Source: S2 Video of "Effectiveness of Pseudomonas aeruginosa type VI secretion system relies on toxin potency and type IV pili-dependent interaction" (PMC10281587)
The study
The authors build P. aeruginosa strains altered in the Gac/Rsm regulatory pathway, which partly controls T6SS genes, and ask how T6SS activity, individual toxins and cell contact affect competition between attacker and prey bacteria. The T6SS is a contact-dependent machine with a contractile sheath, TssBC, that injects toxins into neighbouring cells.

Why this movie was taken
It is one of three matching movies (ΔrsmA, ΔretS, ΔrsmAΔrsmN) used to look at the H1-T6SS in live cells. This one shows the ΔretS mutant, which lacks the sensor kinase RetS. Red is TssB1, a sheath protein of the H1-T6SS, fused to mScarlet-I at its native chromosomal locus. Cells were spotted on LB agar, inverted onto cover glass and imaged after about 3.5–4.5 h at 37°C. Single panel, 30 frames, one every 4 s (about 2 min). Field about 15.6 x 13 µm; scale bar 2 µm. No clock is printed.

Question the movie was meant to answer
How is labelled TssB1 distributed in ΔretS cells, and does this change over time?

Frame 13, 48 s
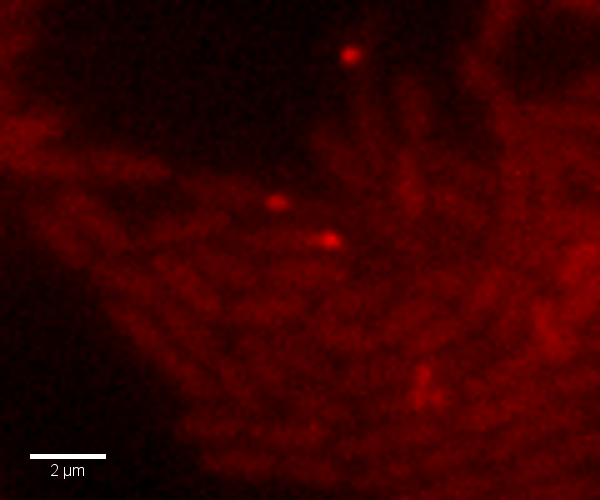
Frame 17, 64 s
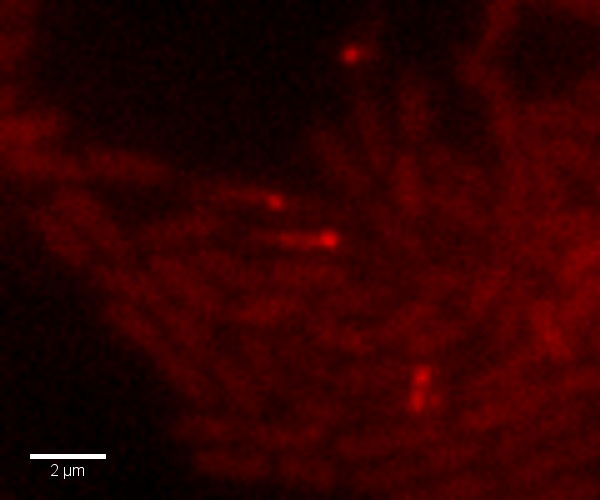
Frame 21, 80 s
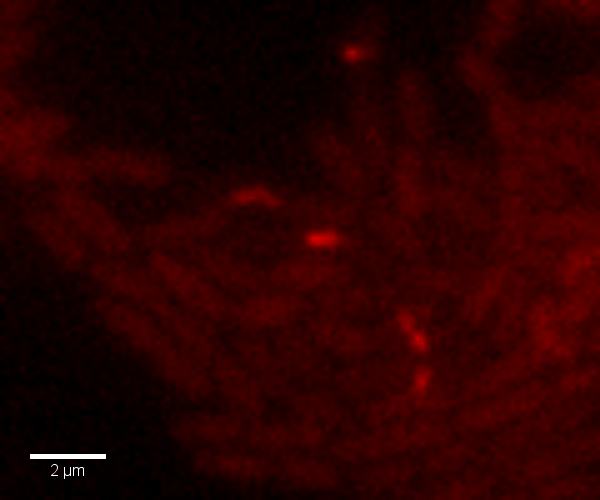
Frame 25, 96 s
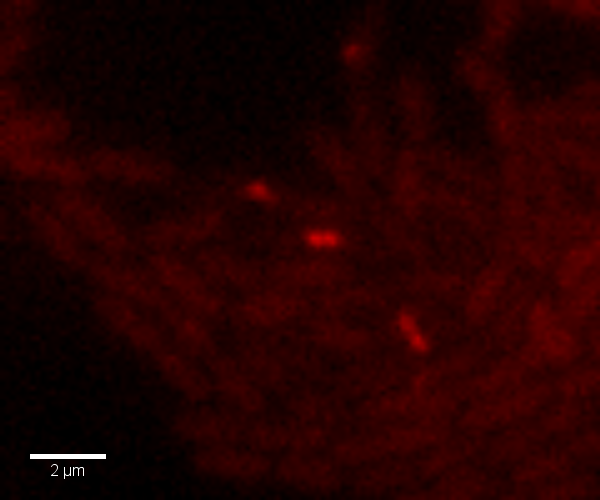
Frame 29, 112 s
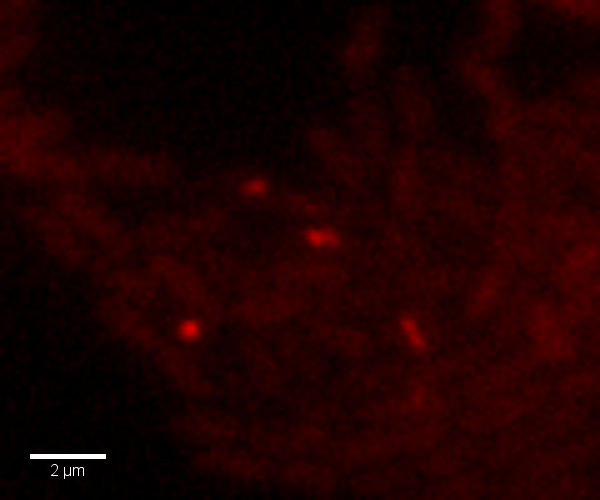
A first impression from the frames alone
Sheath activity seems to march from rod to rod along one line, and the structures clear in roughly the order they formed. Seen: after the older pair fades, a streak builds beside it (44-60 s) and becomes two segments. A new focus appears about a cell width further in at 68 s, and a further lobe lies beyond it by 80-84 s. Clearance follows the same order: the outer segment goes by about 80 s, the inner by about 92 s, and the oblique structure persists. The structures lie roughly across the local rod axes, so they probably sit in successive neighbours touching along their flanks. Known: P. aeruginosa sister cells can answer a neighbour's T6SS attack. Inference: this may be a relay in which each firing provokes the next cell, covering roughly 2 µm in about 30-40 s. The notes treat these events separately and do not describe the ordered progression.

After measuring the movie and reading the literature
Neighbouring bacteria fire close together; relay unproven
In one patch of one movie, four stacked bacteria built toxin-injection sheaths beside one another within about half a minute, the lower two together and the upper two one after the other, which resembles known duels between touching sister cells and does not show that one firing triggers the next cell.

What is missing comes first: nothing in this movie can test whether one cell's firing triggers the next. There is no contraction marker, no H2-T6SS label and no non-firing control. The timing test that could be run does not establish a general rule.

P. aeruginosa builds its H1 sheath where a neighbour has damaged it, and touching sisters can exchange correlated rounds, called duelling. The first reader proposed a relay along a line of rods.

The structures are real. Drift is sub-pixel and bleaching was corrected; sheaths reach 70–140 units against fluctuations of 4–5. They lie across four stacked rods, D, C, B and A from bottom to top. For 2 of these 4 rods, the cell's own free TssB1 confirms the assignment. Rod B dims from 64 s to 0.73 at 80 s; rod A stays level until 76 s, then drops to 0.78 at 84 s; controls average 1.00. B therefore assembled before A, in another cell. Depletion in C and D was inconclusive.

Of three neighbour steps, two are ordered and one is simultaneous. C and D rise together at 44–60 s in the rods that held the older pair, so this is most simply a second round. B follows at 64–80 s and A at 76–88 s. D clears by about 80 s and C by about 92 s, but A and B never clear. D re-arms at 100–116 s, which the first reader missed. C was still bright when B began, and B had not visibly shortened before A began.

Shuffling onset times gave p = 0.012 in this movie, but its three neighbour pairs are exactly the group that prompted the test. Adding the ΔrsmAΔrsmN movie gave p = 0.17–0.34, and that movie alone 0.52–0.86. A rough simulation makes four touching cells uncommon if activity is independent (5–9%) but ordinary if it comes in pairs (21–61%).

My best reading, about 55%, is local duelling: C–D, then B–A beside it, possibly started by unseen H2 shots. B–A shows one round only, so calling it a duel is inference. In ΔretS cells lacking H2, H1-triggered H1 events were about 1%, whereas about half of active cells answered a neighbour's H2 contraction. A true relay is about 15%. Neither of two other movies shows a four-rod sequence.

The paper marks C and D with arrowheads in Fig 1F and counts active cells in Fig 1G; the passages read give no order. PMC11323562 is the nearest opened work. What remains is one unreplicated four-rod example.

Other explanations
(1) H1 relay D/C→B→A, each firing provoking the next: ~0.15. FOR: 2 of 3 steps ordered; flank contact. AGAINST: first step simultaneous; D re-arms at 100 s; no firing is seen before B or A starts (S_up still near full intensity at 64–68 s; O_in neither dims nor visibly shortens before 76–80 s); H1-triggered H1 events were ~1% of H1 events in H2-negative cells (PMC11323562). Contraction without disassembly could go unseen at 4 s sampling.

(2) H2-T6SS shots triggering each H1 assembly separately, no duel needed: ~0.2. FOR: ~70% of ΔretS cells show H2 sheaths, and about half of H1-active cells answered a neighbour's H2 contraction. AGAINST: H2 is unlabelled here; their culture conditions differ.

(3) Chance adjacency of independent assemblies: ~0.08. With an ASSUMED 8 active among 80–100 cells, a touching group of four or more arises in 9–5% of simulations if independent, 27–21% with two pairs, 61–50% if all come in pairs. A segmentation found only 59 resolved rods, a lower bound because rods merge; fewer cells would raise these chances. The pooled timing test does not exclude chance.

(4) One overlying cell or one long sheath: <0.03 for the A–B structure, since the two rods deplete at different times. Less firmly excluded for C–D, whose depletion was inconclusive.

(5) Bleaching, drift or focus artefact: <0.02.

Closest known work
Nearest, opened: PMC11323562. Same: P. aeruginosa ΔretS, TssB1 label, crowded cells, correlated repeated H1 assembly in touching sisters, H1 assembly immediately after a neighbour's H2 contraction. Differs: it defines and models duelling in two cells; no ordered four-cell sequence was found in the passages read. What is left as new is only one unreplicated example of two pairs abutting in four stacked rods, with B–A order timed by pool depletion.

PMC11881912 (opened by keyword): AFM puncture triggers local, repeated H1 assembly within seconds; stimulus is a probe, not a chain of cells.
PMC10441901 (opened by keyword): review summarising duelling of adjacent sisters.
PMC7589516 (abstract only): tit-for-tat model with multiple fire-back.
Basler & Mekalanos 2012 and Basler 2013, tried as PMC3557511 and PMC3616380, are not in the open collection, so multi-cell chains in their movies were not checked.

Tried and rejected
Timing shuffle: significant in S2 alone (p = 0.012–0.013) but post hoc and made only of the selected group; not significant when pooled (p = 0.17–0.34) or in ΔrsmAΔrsmN alone (p = 0.52–0.86). Sites were hand-picked from the tracker output and images.
Blob tracking fragmented moving sheaths. Whole-rod totals were dropped because a control rod drifted up to 1.3. C and D depletion was inconclusive; D's left end even rose to 1.1–1.36 late, and C fell only to 0.85–0.93. Two-Gaussian fits gave no clean firing time, although S_up's centre shifted ~4 px away from B between 68 and 80 s. Rod segmentation undercounts in the crowded sheet (59 rods). Fig 1F brightfield was too coarse to outline the four rods.

